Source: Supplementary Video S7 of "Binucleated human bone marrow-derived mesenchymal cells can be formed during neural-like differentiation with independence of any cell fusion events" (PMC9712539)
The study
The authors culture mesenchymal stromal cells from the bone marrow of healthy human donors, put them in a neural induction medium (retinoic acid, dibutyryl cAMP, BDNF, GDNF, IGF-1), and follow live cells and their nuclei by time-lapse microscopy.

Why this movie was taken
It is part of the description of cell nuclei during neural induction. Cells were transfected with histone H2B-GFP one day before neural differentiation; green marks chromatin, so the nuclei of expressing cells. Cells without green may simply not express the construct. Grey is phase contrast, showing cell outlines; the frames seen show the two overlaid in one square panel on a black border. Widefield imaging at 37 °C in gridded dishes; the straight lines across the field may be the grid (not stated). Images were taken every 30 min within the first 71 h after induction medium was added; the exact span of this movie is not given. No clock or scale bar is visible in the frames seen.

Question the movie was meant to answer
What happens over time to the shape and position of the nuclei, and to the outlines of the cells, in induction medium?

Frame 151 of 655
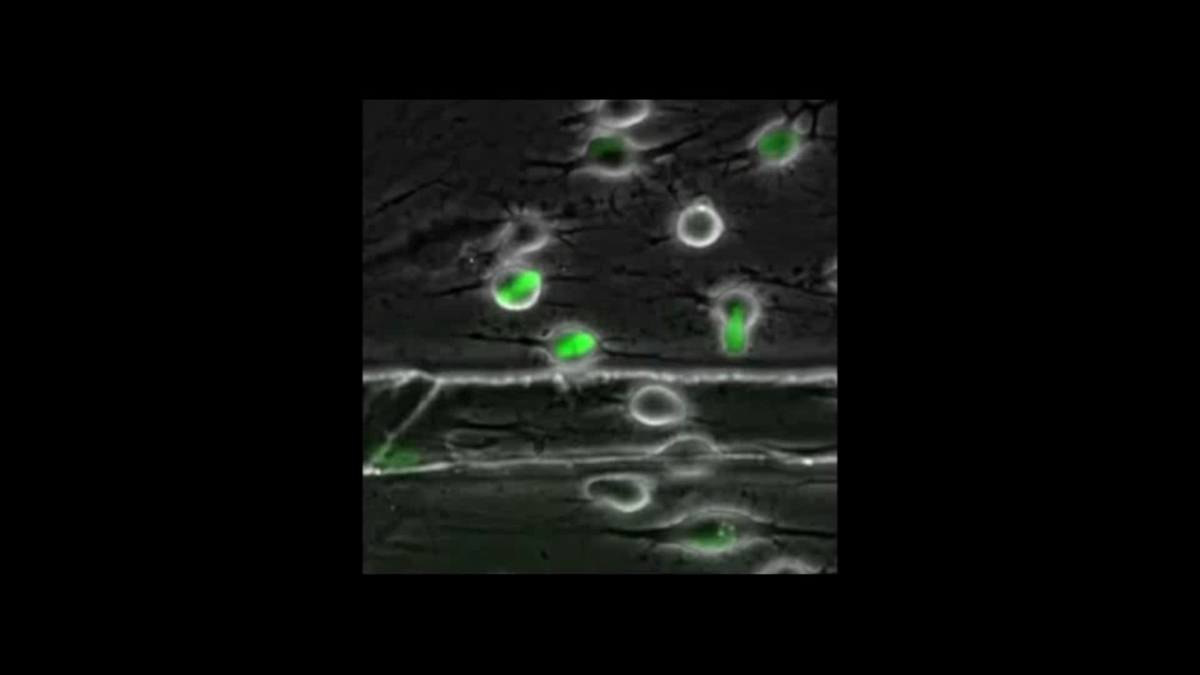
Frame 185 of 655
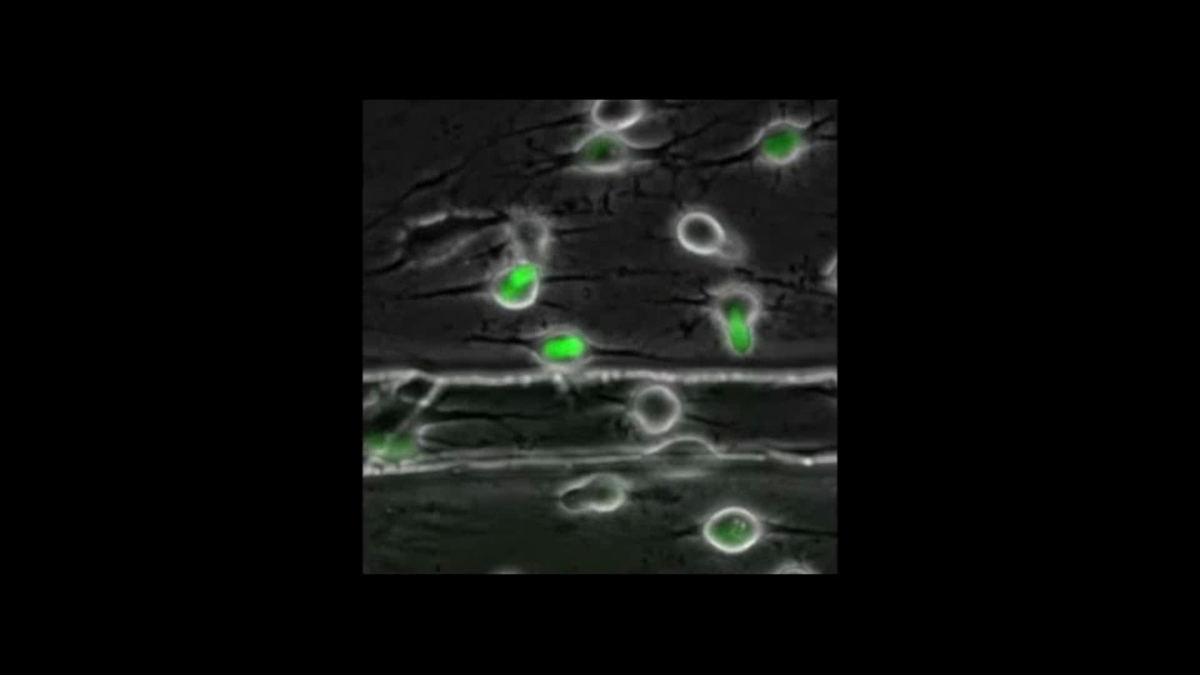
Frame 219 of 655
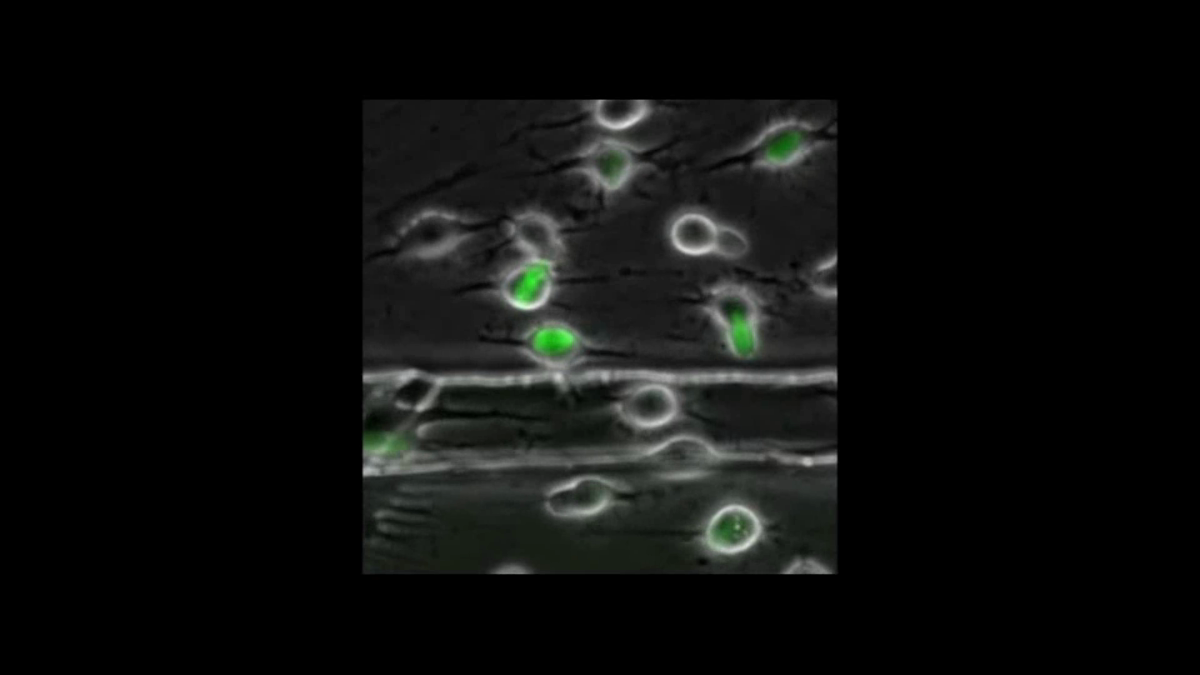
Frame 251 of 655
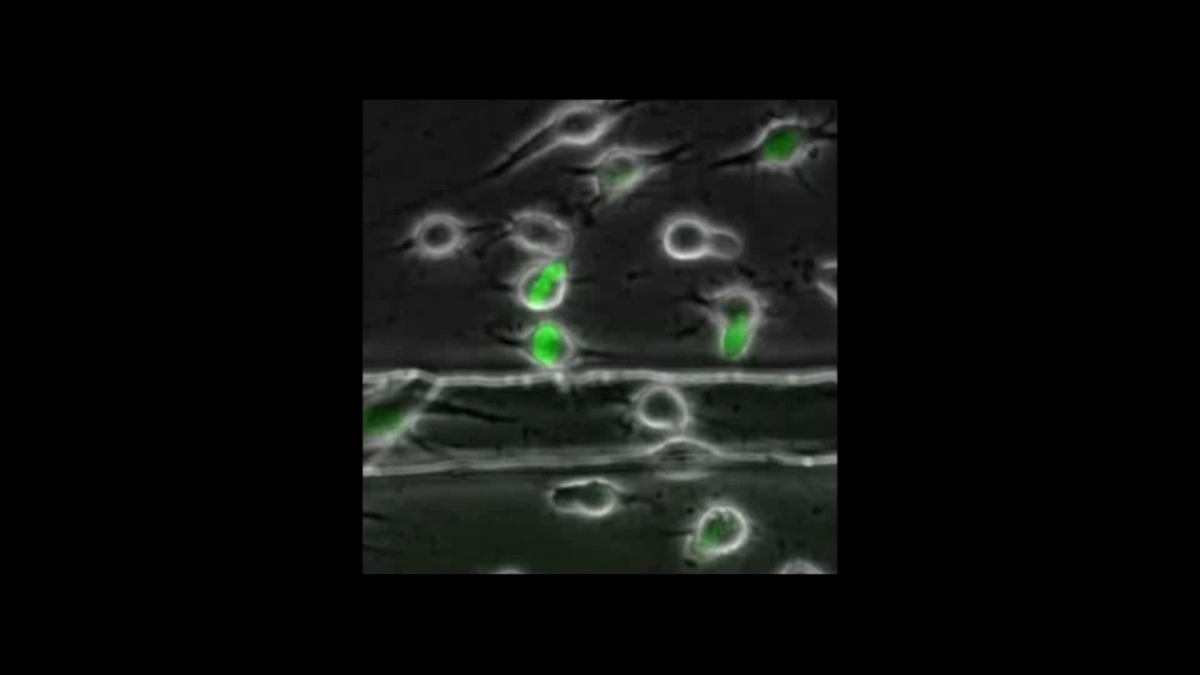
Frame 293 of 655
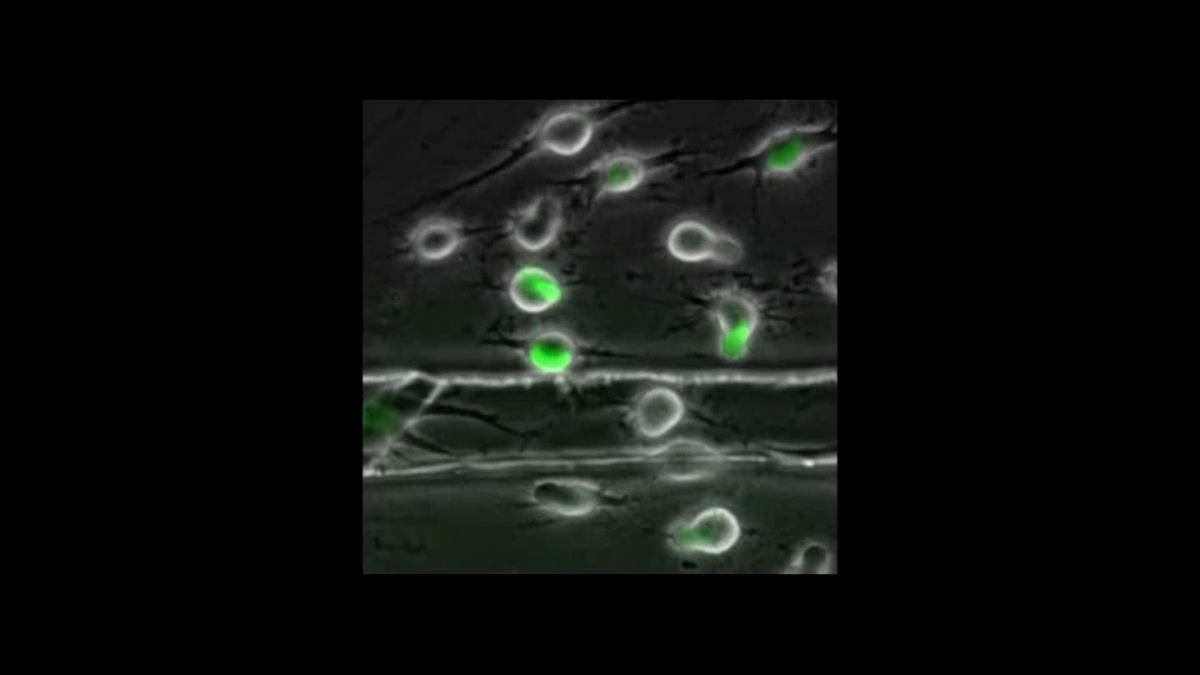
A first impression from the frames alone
One cell's lobe seems to circulate in a single sense for about three turns. Read in order, the lobe points lower-left then down (150-206), right (243-281), up (293-318), left (356), down (369-412), right (430), up (449), left (468-486), lower-left to down (511-561), right (569), up (598), left (617-643) and lower-left (655). By eye this is counterclockwise throughout, close to 1000 degrees in about 30 h if images are 30 min apart. The soma hardly moves. The notes describe separate swings and one three-quarter turn, not this sustained precession. Random motor forces would give reversals. A persistent single sense suggests a polarised or chiral cortical flow, a circulating microtubule-nucleus unit, or slow rolling. Early positions (150-225) rest on a faint skirt that may not be the same lobe. Some steps, such as 561 to 569, are too large to give the direction by themselves.

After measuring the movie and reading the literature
One cell's bulge circles it three times
In one rounded human bone marrow cell that stayed in place, a bulge that may hold the nucleus travelled round the edge about three times in the same direction in 33 hours; none of nine other cells that could be counted did this.

Soon after induction, marrow stromal cells round up and many carry a blunt lobe. The reader claimed that one unlabelled cell's lobe goes round in one direction. In this cell it does. I reduced the movie to its 79 real images, traced images 12-78 and unwrapped the lobe angle. It advances counterclockwise by about 1145 degrees in 33 h, with 30 clear forward steps, two backward and no setback over 26 degrees. Turns took about 13, 8.5 and 8.5 h. Reading shuffled, rotated tiles gave the same angle in 39 of 40. Images 18-30 are a faint skirt that I could not read blind; without them 922 degrees remain. Cruder angle measures give 429-968 degrees, same sign. No step exceeds 72 degrees, and coarser sampling gives the same total.

This is one cell. Of ten cells with a usable angle in four movies, one makes three turns and three make at least one. Another unlabelled lobe in the field advances about 470 degrees, and the kidney nucleus goes more than once round and then reverses. The finger nucleus goes clockwise, a nucleus in S6 swings both ways, and an S2 lobe stays near one side. The S8 nucleus has a counterclockwise bias, but its jumps are too large to count. No common handedness can be claimed.

The key test is whether slow random turning would do. With independent steps it would not. With direction remembered for four hours the chance is 0.004 for the full record and 0.03 for the clear part; allowing for eight traced cells, the latter is about 0.25. Persistence is thus likely but not proven.

What moves is inferred. The cell has no nuclear label. Labelled neighbours show nuclei filling lobes or circling, and left-edge spikes stay in place during one passage of the lobe, which argues against rolling. The motor is untested; cortical flow, microtubules and actin swirl are all open. Long stops facing the neighbour leave room for contact-seeking.

The source paper reports moving protrusions and kidney nuclei moving rapidly around the cell, without direction or turn count in what I read; Fig. 5 includes this cell unmarked. The pictures of Figs S3 and S5 were not seen. The group's 2024 paper excludes body rotation. One-sense nuclear rotation is known in fibroblasts and Caco-2 cells. This is a new case of a known kind. A nuclear dye and images every 1-2 min would decide it.

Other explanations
1. Slow random turning with hours of memory, seen in the best of several cells: about 40%. For: p 0.03 with 4-h blocks before selection, about 0.25 after; 1 of 10 cells; reversals elsewhere. Against: 30 to 2 steps, no setback over 26 deg.
2. Aliased jumps: about 7%. For: S8 nuclei often jump over 100 deg per image. Against: steps here are 72 deg or less and coarser sampling gives the same total. Only faster imaging excludes it.
3. Whole-cell rolling: about 10%. Against: fixed left spikes in one passage. Untested for later turns.
4. Different lobes in turn: about 10%. For: lobe short near images 31 and 62, faint in 18-30. Against: one lobe at a time, in order.
5. Drift, splicing or tracing error: under 2%.
6. Shared counterclockwise handedness: not supported. Counterclockwise: main, second unlabelled cell, kidney nucleus before reversal, S8 bias. Clockwise: finger nucleus (-225) and right nucleus (-173, 5 plus, 5 minus). Balanced: S6 left. Image handedness is unknown.

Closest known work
Nearest: PMC10848534 (Bueno 2024; passages opened). Same cells: nuclei move and make protrusions, body projections stay fixed, 0.1-1.3 um/min, read as contact-seeking. Left as new: a count of about three turns in one sense in one cell; no sense or turn count in the passages I read (its movies were not seen).
PMC6432717 (J Cell Sci 2019; passages opened): fibroblasts on adhesive islands; nuclei rotate counterclockwise with chiral actin swirling. Same: one-sense nuclear rotation. Differs: spread, patterned cells, no orbiting protrusion.
PMC12387757 (eLife 2025; passages opened): isolated Caco-2 cells, clockwise nuclear rotation with cytoplasmic circulation. Same: one-sense rotation for hours. Differs: spread epithelial cells, opposite sense, no protrusion.
PMC5010735 and PMC9337749 (blebs; search result only): migrating-cell protrusions.

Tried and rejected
Whole-cell rolling, drift and simple aliasing.
All cells measured. Usable (10): S7 main +1145; S7 second unlabelled +470 by eye, 10 plus, 2 minus, 30 images read, with one setback (automated trace missed its outer lobe); S7 left unlabelled +192, 8 plus, 5 minus; S7 kidney nucleus automated +294, 14 plus, 6 minus, by eye about +500 then reversal; S7 finger nucleus -225, 11 plus, 14 minus; S7 right nucleus -173, 5 plus, 5 minus; S2 a, +178 automated but that includes a polarity flip, no turn by eye; S2 c, +302, 13 plus, 6 minus; S6 left +54, 18 plus, 17 minus; S6 right +194, 11 plus, 5 minus, but it stays put until the cell spreads.
Uncountable (1): S8, +2765 nominal, 20 steps over 100 deg.
Discarded (5): S7 cell B, -908, 8 plus, 23 minus, clockwise if taken at face value but near-round and its polarity ambiguous; S7 top, +279, 13 plus, 9 minus, near-round; S2 b, mis-tracked; S2 d, +251, not viewed; S6 mid, lost. My first draft counted three usable S2 cells; it is two.
Shared counterclockwise handedness: not claimed.

